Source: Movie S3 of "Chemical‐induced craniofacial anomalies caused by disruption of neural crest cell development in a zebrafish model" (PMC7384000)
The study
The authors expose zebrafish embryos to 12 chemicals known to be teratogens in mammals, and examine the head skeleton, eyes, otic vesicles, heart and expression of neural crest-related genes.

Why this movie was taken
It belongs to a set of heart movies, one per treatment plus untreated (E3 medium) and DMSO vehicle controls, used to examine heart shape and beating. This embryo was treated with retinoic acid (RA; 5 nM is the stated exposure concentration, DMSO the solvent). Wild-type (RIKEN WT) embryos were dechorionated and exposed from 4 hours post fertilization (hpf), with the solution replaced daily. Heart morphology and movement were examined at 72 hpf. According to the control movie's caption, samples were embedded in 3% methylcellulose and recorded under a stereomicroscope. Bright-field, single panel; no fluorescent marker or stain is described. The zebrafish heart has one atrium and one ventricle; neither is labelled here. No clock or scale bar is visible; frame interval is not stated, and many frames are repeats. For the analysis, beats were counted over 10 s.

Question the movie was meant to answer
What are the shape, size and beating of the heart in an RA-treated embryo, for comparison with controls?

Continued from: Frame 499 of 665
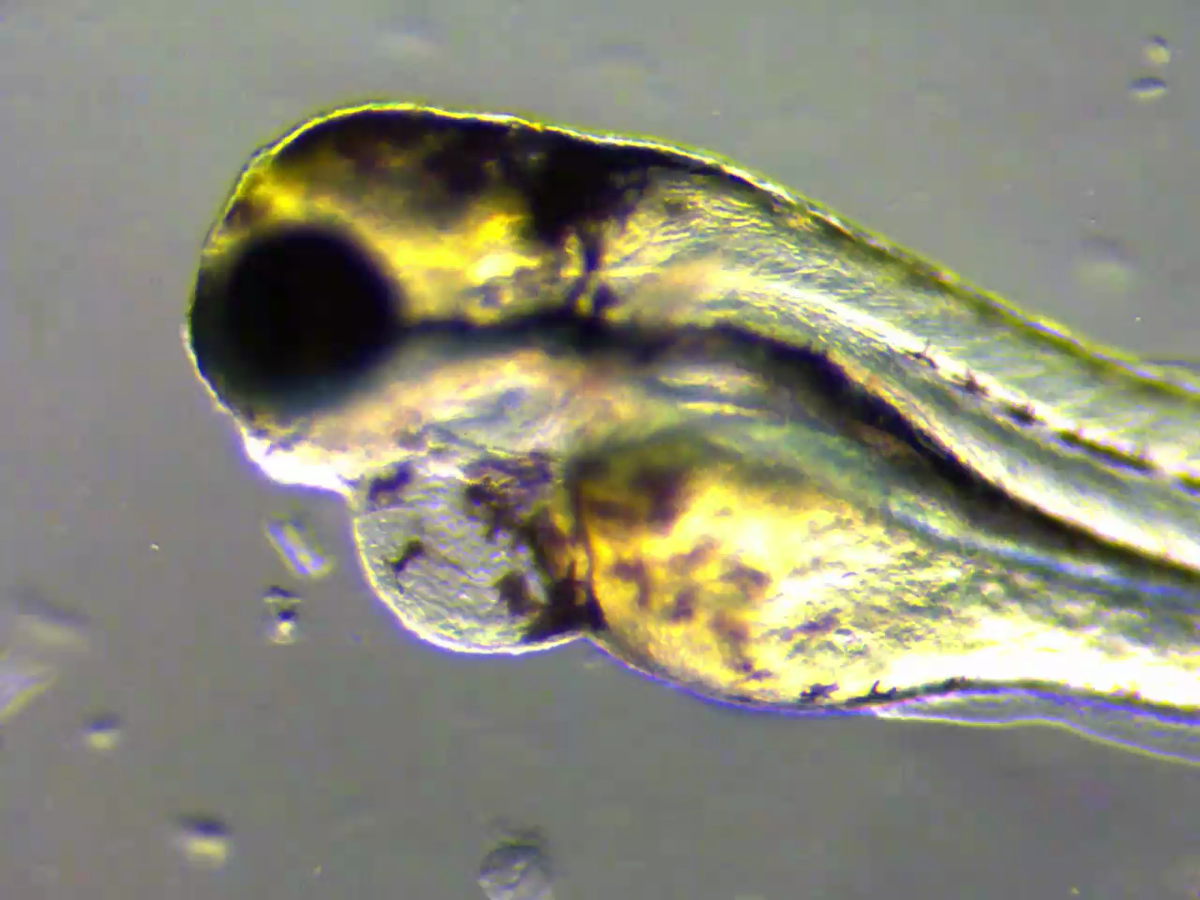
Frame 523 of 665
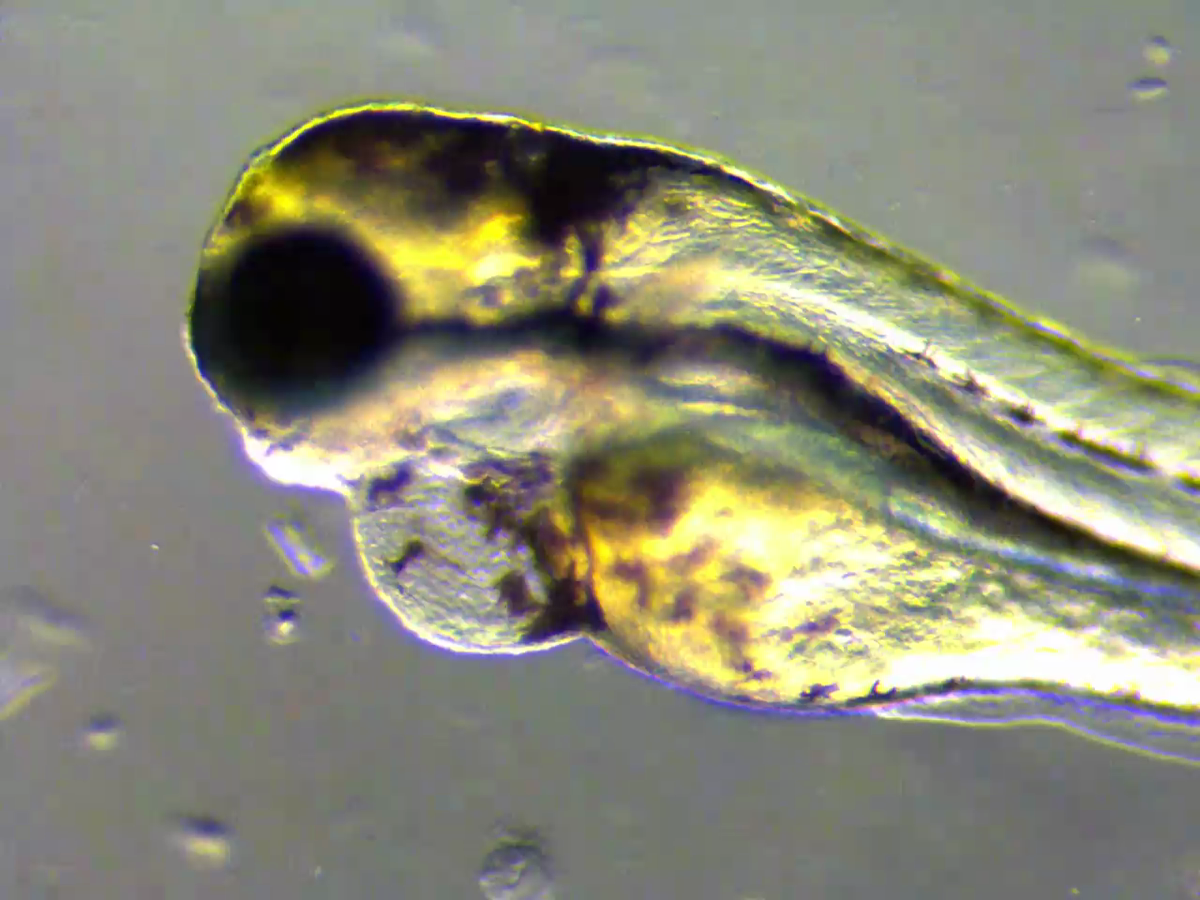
The heart completes one more beat and ends contracted. The chamber nearest the yolk stays folded through frame 503, is full at 507 with its pale, rounded lower edge back in the sac, and has drawn up again by 511 to 513. It remains narrow through 523. This filling comes about 18 to 22 frames after the last, compatible with the same pacemaker given sparse sampling. A full phase of about six frames fits the recent beats.

At 511, just as this chamber empties, the tissue immediately in front of it, toward the throat, sinks and extends forward. The same movement has followed each emptying so far. A downstream segment receiving blood would behave this way, though release from a pull by the rear chamber could look similar. The swollen sac keeps its outline.

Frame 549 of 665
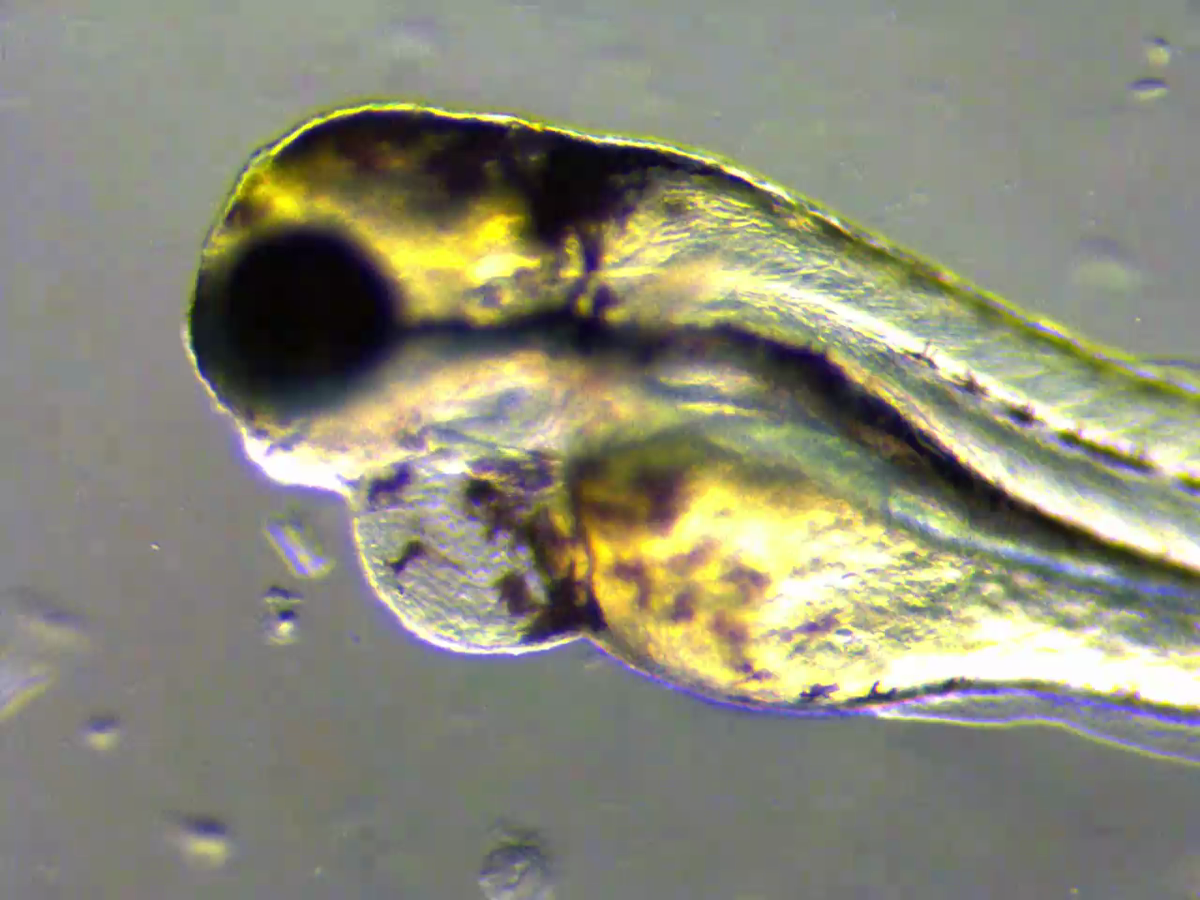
The heart completes one more beat and is starting the next filling. The chamber nearest the yolk is full by frame 527, with its pale, rounded lower edge back in the sac, and still holds volume at 533. By 535 it has folded up against the roof, and it stays narrow through 545. At 549 its dark content looks smoother and a faint lower edge is returning, less distinct than at 527. The filling comes about 20 to 24 frames after the last, and one steady pacemaker still fits.

The full phase again lasts about six to eight frames, so it is brief but repeatable. The front part sinks as this chamber folds at 535 and is already lifting at 547, as the next filling begins. That repeats what it did in the last beat, and keeps alive the idea of a second, out-of-step segment.

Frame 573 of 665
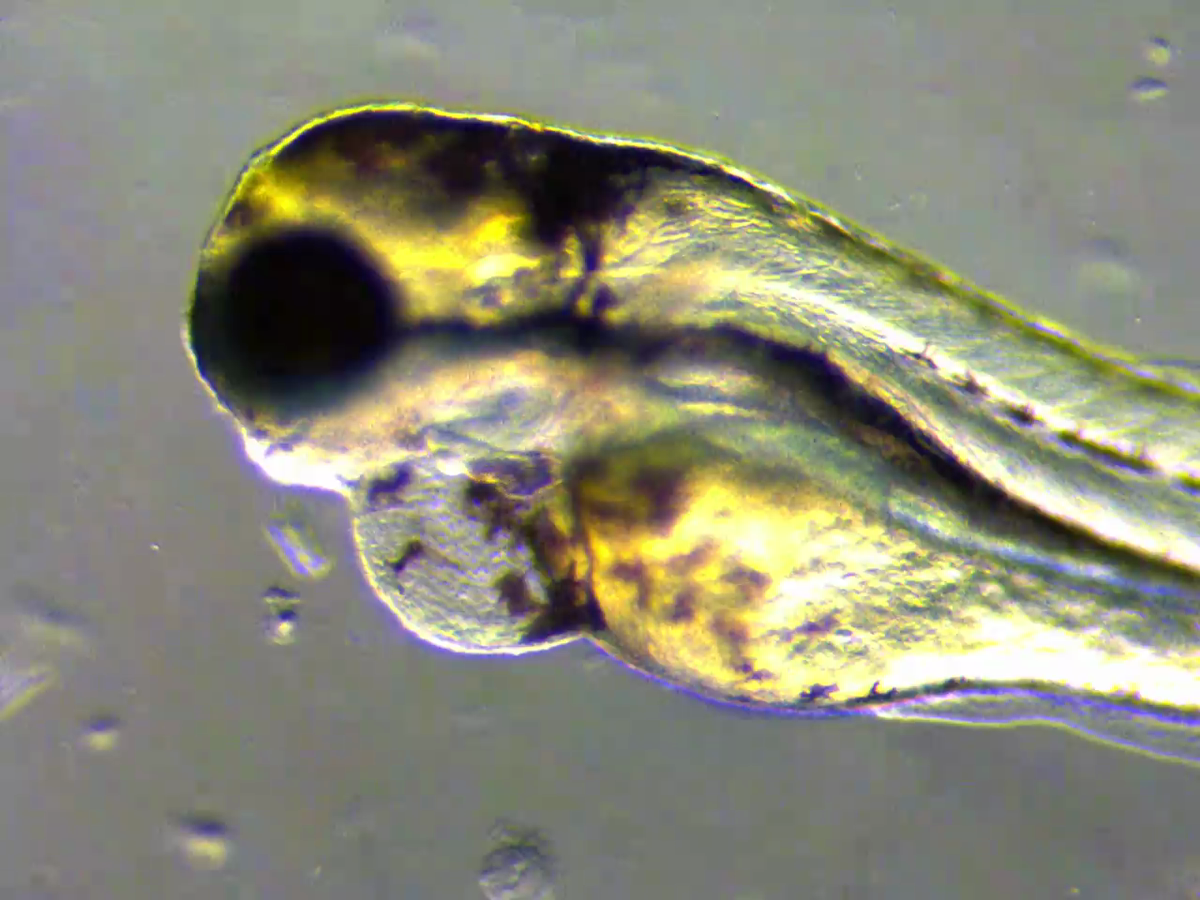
The heart fills, contracts and fills again, so the interval ends with the chamber nearest the yolk relaxed and full. The faint lower edge at frame 549 was indeed early filling, because by 551 that edge is distinct and reaches into the sac. The chamber has folded up beneath the pharynx by 557, stays narrow through 569, and is full again at 571 to 573. The two fillings lie about 20 to 24 frames apart, further support for a single steady pacemaker. Emptying again takes no more than about four frames, as expected if coupled myocardial cells contract nearly together.

The front part, toward the throat, is lifted and drawn back at 551 and again at 571, and sinks forward in between. A small patch there brightens in the lifted state, which probably reflects moving tissue bending light differently rather than blood. The timing is still opposite to the rear chamber, as a ventricle's would be, but the movie does not identify it as one.

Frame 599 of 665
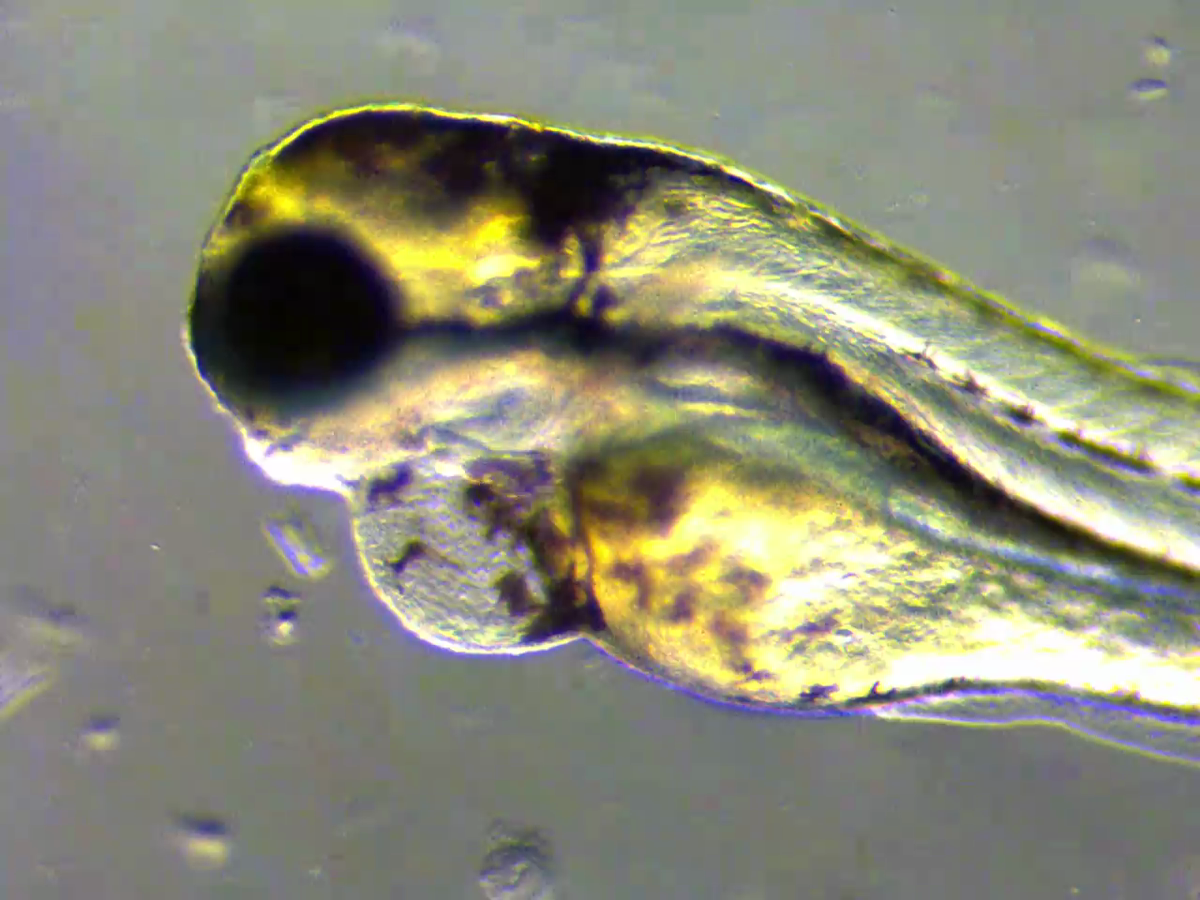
The heart completes one more beat and ends contracted. The chamber nearest the yolk, full at frame 573, has drawn up beneath the pharynx by 577 and stays narrow through 589. It is opening by 591, its pale lower edge is back in the sac at 593 to 595, and that edge is gone again by 599. This filling follows the last by about 18 to 22 frames, still consistent with one steady pacemaker, and both emptyings take no more than about four frames, as expected of coupled myocardium.

The bright patch just in front of this chamber, toward the throat, belongs to tissue that changes position with each beat, and it has dimmed and sunk at 599 now that the chamber is empty. In a normal heart the ventricle ejects while the atrium refills, so a ventricle should change shape out of step with this chamber, as this tissue does. Tissue passively tugged by the beating chamber could also move this way, so a pumping ventricle is likely but unproven. The swollen sac keeps its outline.

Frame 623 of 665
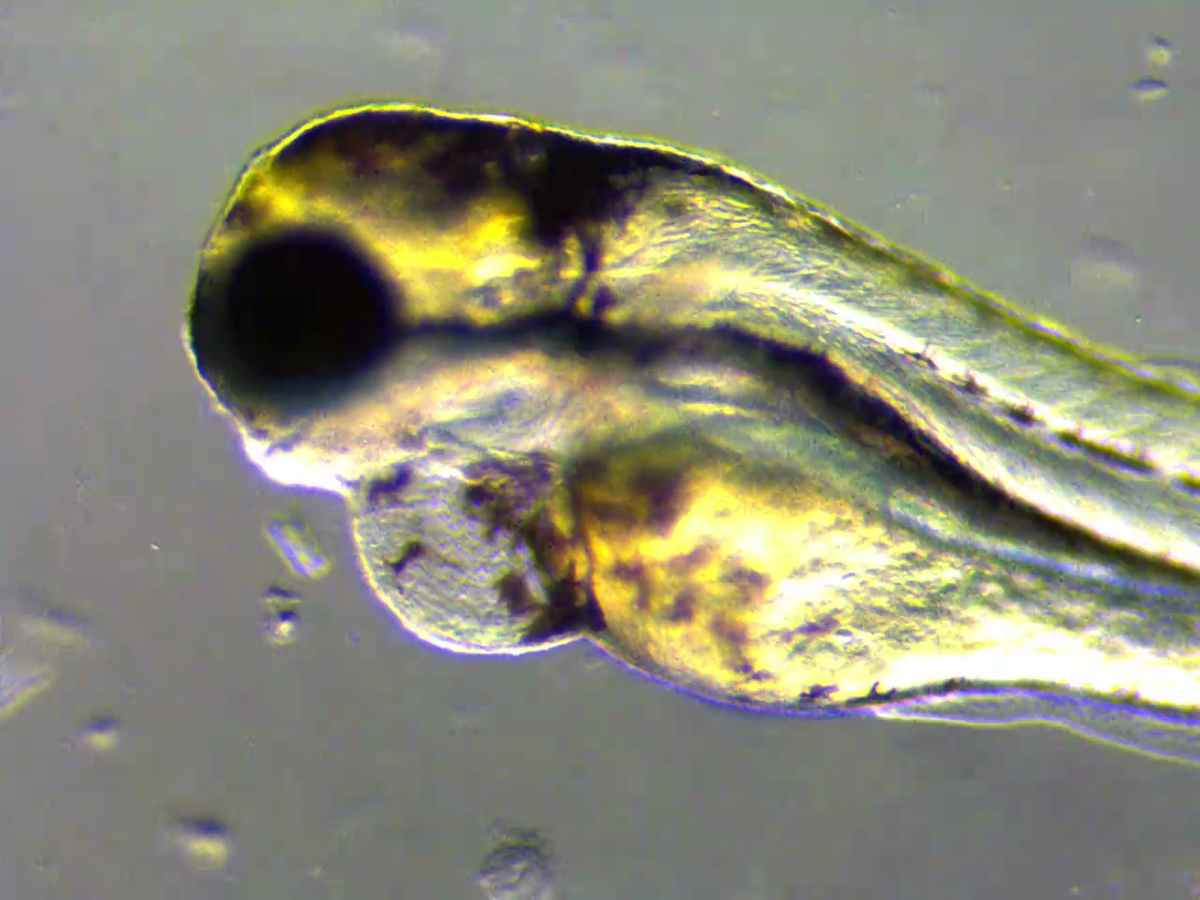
The heart completes one more beat and ends contracted. The chamber nearest the yolk stays folded beneath the pharynx through about frame 611, is opening by 613, and is full through 619, with its pale lower edge hanging into the sac. By 621 it has drawn up again. This filling follows the last by about 20 to 24 frames, so one steady pacemaker still fits. Emptying again takes no more than about four frames, as expected of coupled myocardial cells shortening nearly together.

The tissue just in front, toward the throat, again lifts and draws back from 613 and sinks at 621, out of step with this chamber. Its regular recurrence supports a second moving segment. Whether that segment contracts on its own impulse or is carried by its neighbour stays open, because both ends change within the few frames the movie can resolve. The pericardial wall stays still, so the beating heart still barely loads the swollen sac.

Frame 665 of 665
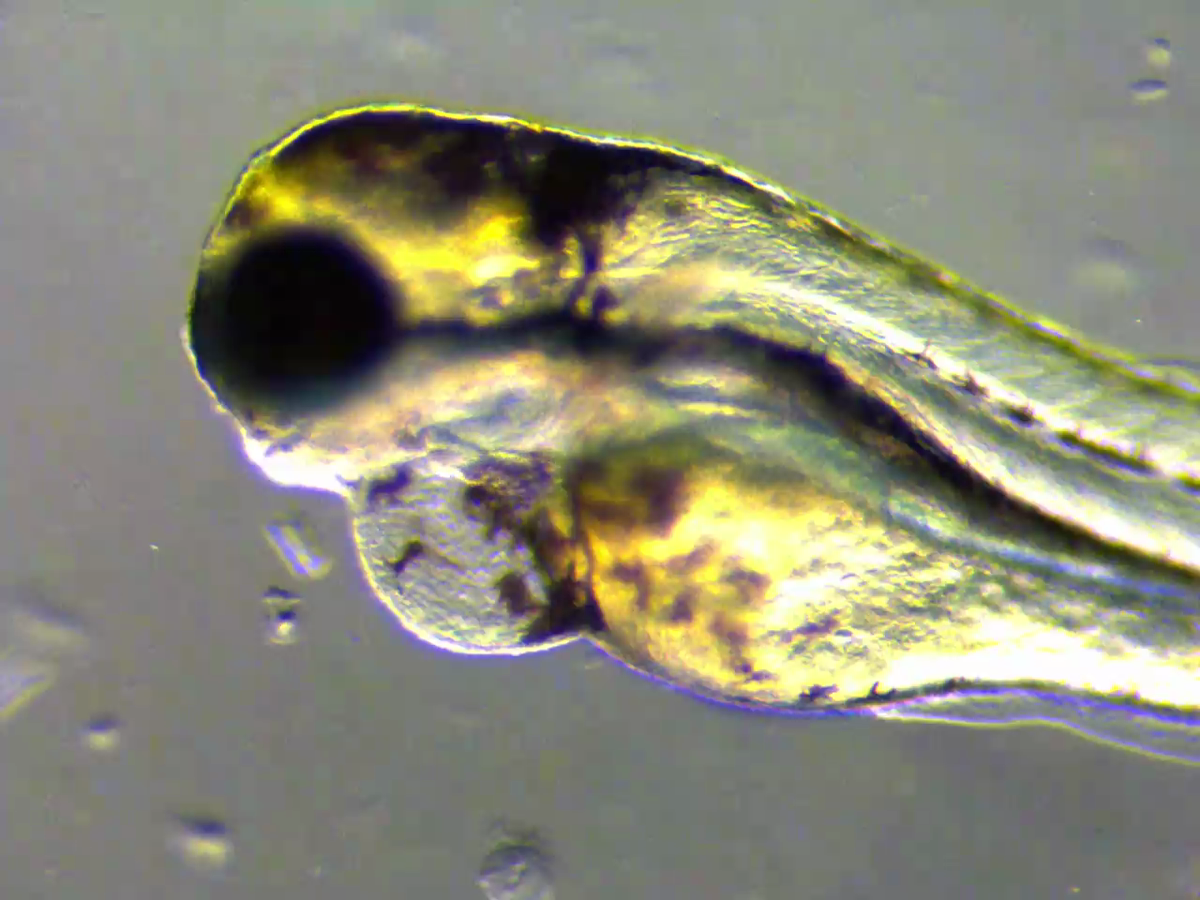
The heart ends the movie contracted, after two more beats. The chamber nearest the yolk fills at about frame 633, has folded by 641, stays narrow beneath the pharynx through 655, opens within about three frames, and is full from 657 to 661, with its pale, rounded lower edge in the sac. By 663 it has folded up again. The fillings come about 20 and 24 frames apart, so one steady pacemaker remains the best reading.

Filling is as abrupt as emptying, which argues against a wall that relaxes slowly. The front part lifts back in the same few frames as the rear opens, so a front contraction displacing volume rearward could drive that filling. Sustained contraction, late venous inflow or rest could explain the long narrow phase, though repeated frames could distort the timing.

Overall, this embryo has a small heart beating rhythmically at the roof of a swollen, motionless sac, consistent with RA disturbing heart formation more than pacemaking. Its front and rear parts move in opposite phase with every beat, but forward pumping was never shown, and the RA effect needs the controls and a time scale.

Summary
A vertebrate heart beats when inflow pacemaker cells excite coupled myocardium, which shortens together, then relaxes and refills. In this RA-treated embryo a small heart at the roof of a swollen pericardial sac does this from the first frames to the last. The part nearest the yolk, probably the venous end by position, is full at 3, 251 and 399 and folded up at 7, 523 and 665. The front part, toward the throat, moves the opposite way in every beat, lifting back as the rear fills and sinking forward as it empties.

There are 31 fillings in all. From frame 33 to 657 they come about 21.5 frames apart (18 to 26), with no lasting change in spacing, so one steady pacemaker probably drives the beat. The longer first gap is not biology, because both control movies open with a similar hold. The yolk-side chamber is full for about six frames and narrow for the rest. The sac keeps its size and its wall stays still throughout, probably because fluid separates it from the small strokes.

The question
The movie answers this partly. The heart looks small within an enlarged sac and lies along the sac's roof between pharynx and yolk. In the untreated and DMSO control movies the sac is a shallow curve under the head, closely filled by the heart. A stretched, poorly looped tube would fit the treated heart. It has two parts moving out of step, as two chambers would, but nothing identifies which is atrium or ventricle. Beating is regular: compare the full chamber at 251 and 399 with the narrow one at 523 and 665. Counted in frames per beat, it is close to the controls (about 21.5, against 19 untreated and 20.6 in DMSO), so a gross slowing is unlikely if the movies share a frame rate. Each stroke moves little volume, so output is probably low, although I saw no ejected blood. Absolute size and rate need a scale bar and frame interval, and attributing the defect to RA needs more embryos.

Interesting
1. The front part moves farther than the rear and in opposite phase. It could be a ventricle ejecting as the atrium refills, or a segment dragged by its neighbour. The opposite motion is certain; the chamber identities are not. Atrial and ventricular myosin staining would show which chambers exist, and calcium imaging in pigment-free embryos would test conduction.

2. The yolk-side chamber is full for only about a third of each cycle. In the DMSO control, blood fills the atrium for about two-thirds of the cycle and the ventricle for about a third. So the rear part either is an atrium that fills late, or is filled by the front part's contraction, or is not atrium at all. Confidence is low, because repeated frames blur the phases. High-speed imaging with labelled red cells and a calcium reporter could separate these.

3. No red column of blood is evident at the inflow or in the chambers, although both control movies show one clearly. The dark content of the yolk-side chamber keeps its colour whether full or empty and resembles the nearby melanophores. Few circulating red cells would explain this, but so would pigment or focus hiding the blood. Confidence is moderate that little blood is visible and low about why. Tracking gata1:DsRed red cells in embryos without melanin would decide, and would also show whether blood leaves the heart.

